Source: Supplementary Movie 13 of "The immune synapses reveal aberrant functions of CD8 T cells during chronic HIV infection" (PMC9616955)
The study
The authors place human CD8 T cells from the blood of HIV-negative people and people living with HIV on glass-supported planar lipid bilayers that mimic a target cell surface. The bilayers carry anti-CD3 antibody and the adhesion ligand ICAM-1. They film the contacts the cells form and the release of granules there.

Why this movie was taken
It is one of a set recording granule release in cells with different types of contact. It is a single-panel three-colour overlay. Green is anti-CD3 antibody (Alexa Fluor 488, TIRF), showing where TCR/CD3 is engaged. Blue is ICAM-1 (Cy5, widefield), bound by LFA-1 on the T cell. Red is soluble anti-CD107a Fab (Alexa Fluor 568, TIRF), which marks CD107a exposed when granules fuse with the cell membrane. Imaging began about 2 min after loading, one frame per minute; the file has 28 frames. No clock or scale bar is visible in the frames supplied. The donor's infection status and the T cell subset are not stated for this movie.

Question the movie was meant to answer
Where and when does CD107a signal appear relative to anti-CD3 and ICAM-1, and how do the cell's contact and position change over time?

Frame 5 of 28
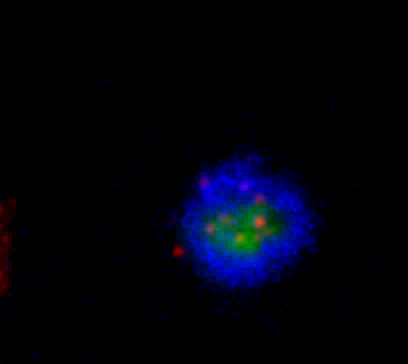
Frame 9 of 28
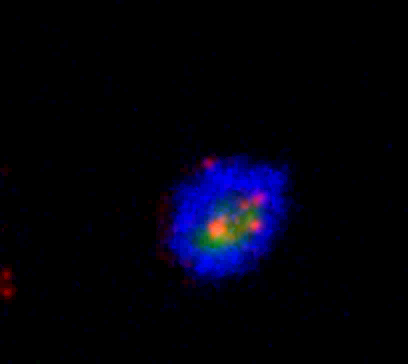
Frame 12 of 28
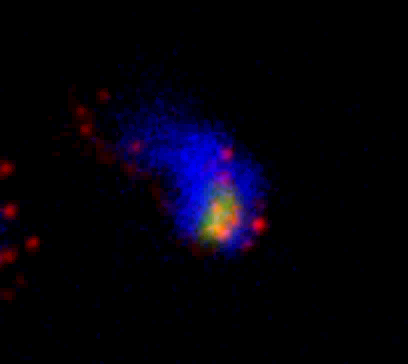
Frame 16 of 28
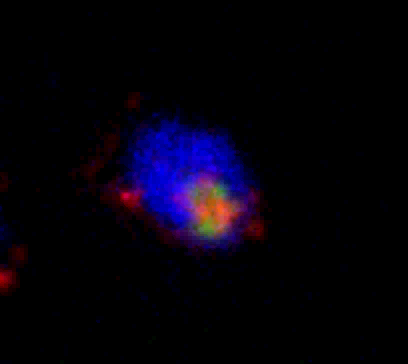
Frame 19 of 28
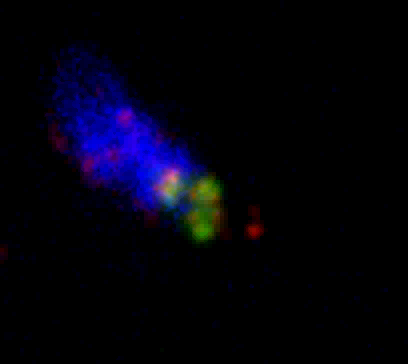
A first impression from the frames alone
The CD107a deposit behind the cell may be one of the first release sites in the synapse centre, abandoned when the TCR domain slid off it. The notes date this immobile spot from frame 12 and read it as peripheral fusion or displaced material. Comparing panels by eye, a CD107a spot lies within a few percent of a contact diameter of the same place in almost every earlier frame: at one side of the TCR area in frame 2 (faint in frame 3), bright in the TCR centre in frames 4-8, and at the domain's flank in frames 9-11. From frame 12 the isolated deposit occupies that place until the end. Between frames 8 and 12 the anti-CD3 domain shifts to one side by roughly a fifth to a quarter of a contact diameter, which would uncover it. If it is one object, CD107a-bearing material was anchored to the bilayer within minutes, under a closed ring, and did not move with the TCRs. Much apparently sustained central CD107a could then be old deposit rather than repeated fusion. Identity is inferred, because other CD107a spots crowd this area and frames are one minute apart.

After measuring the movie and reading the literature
Early granule-membrane spot stays put as cell leaves
In one filmed killer T cell, one point of the surface carries a granule-membrane marker from about the second minute of filming, keeps it while the receptor cluster slides away, and still carries it behind the departing cell some 20 minutes later, although one-minute frames cannot prove it is the same material throughout.

Three things could not be settled: whether this is one object (needs faster imaging), whether fusion made it, and whether it lies outside the cell (needs wash-off and staining). Everything below is one site in one cell.

When a killer T cell releases granules, CD107a from the granule membrane appears on its surface. Was the CD107a spot left behind this crawling cell made late at its edge, or is it one of the first release sites?

I fixed the site using late frames only, when the spot is isolated, and looked back. A CD107a spot lies within 8 display pixels in 10 of 10 frames from 2 to 11, mean 4.3, in a contact about 115 pixels wide. Almost no other place in the early TCR zone does as well, and rotated patterns never match. A persistence map from frames 2-11 alone peaks within 1.5 pixels of the later deposit. From frame 4 to 13 the anti-CD3 domain moves about 40 pixels while the spot varies by under 3 pixels sd. The domain slid off the spot.

A faint companion 21 pixels away shares the late stage jitter; its place is clearly bright in frames 5, 9 and 10 but not convincingly in five others, and it is no optical ghost. A second immobile spot, under the ICAM-1 contact from frame 19, is uncovered by frame 25.

Against: in frame 6 the spot splits; it merges with neighbours in 10-11; it steps 7 pixels at frame 9; its intensity is not conserved. Frame 1 shows no spot at the site and cannot be registered. Added material at an anchored site would look the same. I put one continuous object at about 60%. The spot is on the flank of the TCR zone, not its centre.

Fig. 6c shows the deposit, with a thin bright-field line trailing toward it, so membrane held by a retraction fibre is as open as released particles.

The wider inference, that much sustained central CD107a is old, is not supported: one durable early site here, and no persistence clearly above chance at longer lags in 3 other cells, a weak test because none left its contact.

The paper reports release at the first attachment site and granules along the trajectory, without tracing this deposit. Attack particles left at first attachment sites and ectosome trails are known. What is left is a live trace of one CD107a site from beneath a ring-shaped contact to behind one cell: a modest new case.

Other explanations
1. Repeated release, or added material, at one anchored site (about 25%). For: brightness rises and falls, frame 6 splits, bright material surges nearby in 8-11. Against: the spot persists after the cell has left (about frame 19 on), so the last part is one deposit. The movie cannot separate this from one growing object.
2. Chance handover between spots in a crowded area, the early spot swept left at frames 8-9 and another arriving (about 10%). For: the 7 px step and new bright material at (213,228). Against: ranks of 0.0003-0.002; (255,225) is already occupied in frame 9.
3. Cell membrane held by a retraction fibre rather than released particles (concerns what it is; quite plausible, untested). For: a thin trailing line in the Fig. 6c bright-field panel and a faint chain of CD107a spots toward the deposit. Against: the line is not seen to reach it, and nothing clearly joins it in the movie.
4. Fab aggregate or debris on the glass before landing (about 5%). For: immobility; debris at the left edge; frame 1 unregistered. Against: no spot at the site in frame 1.
5. Camera defect or optical ghost: rejected.

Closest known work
Nearest: PMC8873490 (opened). Mouse CTLs on anti-CD3 bilayers release attack particles that remain attached as individual entities; cells then migrate "away from the initial attachment site, leaving SMAPs behind". Same: anchored deposits left at the first site. Differs: granzyme B, TSP-1 and WGA rather than CD107a, and no single spot followed from beneath a synapse to behind the cell in the passages read. Left as new: only that live trace, in one human cell.
PMC6748831 (opened): helper T cells turning into kinapses leave bilayer-tethered TCR/CD40L ectosome trails, citing Choudhuri 2014 (not opened). LAMP-1 was not enriched (<1%), so CD107a deposits would be a different class.
PMC7519227 (opened): NK cell secretions imaged after cell removal; SMAPs and CD63+ vesicles; no time course in the passages read.
PMC7614748 (opened): CTL TCR ectosomes; no CD107a deposit in the passages read.

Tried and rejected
Stage drift or co-movement with the TCR domain: rejected. Optical ghost: rejected. Registering frame 1 to frame 2: failed, at most 2 of 9 spots match. Continuity by intensity: not supportive (crowding, saturation, blur).
Persistence in Movies 9, 11, 15: at lag 8, 0.10 against 0.09 by rotation, 0.02 against 0.01, 0.05 against 0.04; lag 1 is slightly above rotation (0.14/0.09, 0.05/0.03, 0.10/0.06). These were not corrected for jitter, red is dim and the focal synapse has few spots, so this is weak negative evidence.
Second spot against main spot, frames 19-28: r=0.77 in x but 0.08 in y, where frame 24 is mislocated; offsets in the other nine frames agree within about 5 px in x and 2 px in y.

